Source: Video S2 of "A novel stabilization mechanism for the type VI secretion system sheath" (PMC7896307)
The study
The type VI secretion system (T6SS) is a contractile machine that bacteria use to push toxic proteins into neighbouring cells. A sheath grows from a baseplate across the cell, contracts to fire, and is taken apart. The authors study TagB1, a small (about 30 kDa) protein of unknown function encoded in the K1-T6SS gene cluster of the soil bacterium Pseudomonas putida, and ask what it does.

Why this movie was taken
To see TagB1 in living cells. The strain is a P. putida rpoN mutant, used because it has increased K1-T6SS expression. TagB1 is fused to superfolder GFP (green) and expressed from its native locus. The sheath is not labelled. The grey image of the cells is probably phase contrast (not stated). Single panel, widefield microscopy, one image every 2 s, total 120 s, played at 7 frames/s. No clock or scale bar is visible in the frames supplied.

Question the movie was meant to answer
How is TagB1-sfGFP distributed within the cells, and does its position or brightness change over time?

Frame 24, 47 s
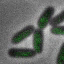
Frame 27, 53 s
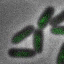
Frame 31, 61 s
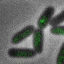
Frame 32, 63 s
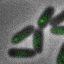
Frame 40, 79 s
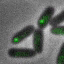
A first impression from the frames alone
TagB1 fills a nearly fixed site over tens of seconds, possibly before a sheath end could be there. Frames: both clusters seen from the start grow brighter in place, without lengthening or travelling, for 30 s or more. The sister movie described in the notes shows a sheath taking about 40 to 50 s to grow and staying fully extended for under 10 s. Inference: if the cells are comparable, TagB1 arrives well before full extension. A protein riding the growing tip should move, and one that joins only after extension should not dwell this long. TagB1 may sit at the baseplate, or mark in advance the envelope site where the sheath end will be caught. A sheath growing along the optical axis would hide tip travel.

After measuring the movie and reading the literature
TagB1 builds up in place at the baseplate
In two neighbouring bacteria a small protein of the toxin-injecting machine gathers at one nearly fixed spot for about half a minute and then vanishes within one to three images, and the source paper already shows, in other cells, that such spots mark the base of the growing machine.

This movie cannot show which end of a sheath TagB1 occupies, because the sheath is not labelled; that test cannot be run here. What it shows is narrower. Two of two clusters named by the first reader, in two cells, brighten without net travel and then vanish.

TagB1 belongs to the contractile machine with which Pseudomonas putida injects toxins. In the upper cell the cluster doubles in strength by 81 s and is gone two to three images later. In the second it doubles between 63 and 98 s and is lost between two images. Net shifts are 0.2 and 0.4 pixel once the spots are compact, although single-frame positions wander by up to a pixel. The same width measure that follows the labelled sheath in the sister movie from 2 to 7 pixels finds no lengthening in the compact clusters.

Several measurements qualify the reader's wording. Filling is uneven: the first cluster is flat from 61 to 75 s and the second is flat for about 12 s. The first cannot be dated to 47 s, since material spread from the earlier cluster already lit that place; a compact spot is clear from about 53 s, so only one of two is certain to last 30 s. The first shifts by 0.9 pixel while still forming, which I take for sharpening. Widths in the earliest frames are too noisy to judge. Quiet regions decline through the movie, so bleaching or depletion is present, but neither would make spots brighten.

The source paper supplies the missing test in other cells. In one full two-colour cycle TagB1 is first seen where the sheath began, in the 10 s panel, and is lost at contraction; in a second example it sits at the end toward which the sheath contracts. It contacts baseplate proteins, is absent from 0 of 808 tssA1 cells as foci, and can return to the same place. So the baseplate reading is well supported; the pre-marked capture site is contradicted; arrival before the sheath is unsupported. One caution: in the printed red channel the sheath looks largest at 20 to 30 s, before TagB1 peaks, so growth until 56 s cannot be checked by eye.

The finding is in print. Fig. 2A points at these two clusters, Fig. 2B and Fig. S5 plot twenty more, and Fig. 5 draws TagB accumulating at the baseplate. The nearest other paper opened, PMC6745524, shows P. aeruginosa TssA1 as a fixed spot at sheath initiation sites. What is left is only a position and width trace for two spots. Interest is low.

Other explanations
(1) TagB1 marks in advance the opposite envelope site that will catch the sheath end: explains a fixed spot and is not excluded by the movie; contradicted by both two-colour examples, S7A and S7B. About 3%. (2) TagB1 rides the tip and sheaths along the optical axis hide the travel: not excluded by two foci in a widefield movie; unlike TssA1, which moves in the plane in Fig. 1G; Fig. 3B argues against. About 2%. (3) TagB1 at the baseplate before any sheath: the paper shows red sheath signal in the 0 s panel and TagB1 from the 10 s panel, though the label is dim and only selected panels are shown. About 3%. (4) Bleaching, drift, saturation or coding: quiet regions do decline, but local rises followed by losses at different times (frames 18, 42-43, 50) are not explained by a global change. Under 1%.

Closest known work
PMC7896307 (opened): the source paper; same foci, same reading; nothing biological is left as new, only a position and width measurement for 2 foci. PMC6745524 (opened in passages): P. aeruginosa TssA1 forms a membrane spot before the sheath signal, the sheath extends away from it, and it may stay for another round. Same: fixed site at sheath initiation. Differs: other protein and organism, arrives before the sheath. Same paper: V. cholerae TagA in over 80% of cases sits where the far sheath end meets the cell periphery, the behaviour that rival 1 would need. PMC6657622 (not opened, abstract only): P. aeruginosa TssK forms transient structures correlated with sheath dynamics.

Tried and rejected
Steady filling: rejected as worded; both foci have plateaus. Start of A at 47 s: not secure. A's 0.9 px shift as tip travel: unlikely, no significant shift after frame 31, but the early part is an inference. Lengthening, using one measure for sheath and foci: found in the sheath, not in the foci once compact; noisy in early frames. My earlier statement that quiet regions stay steady was wrong: they decline. My earlier 4 to 7 px width for A comes from noisy frames. Four literature searches gave no other report of TagB1 location.

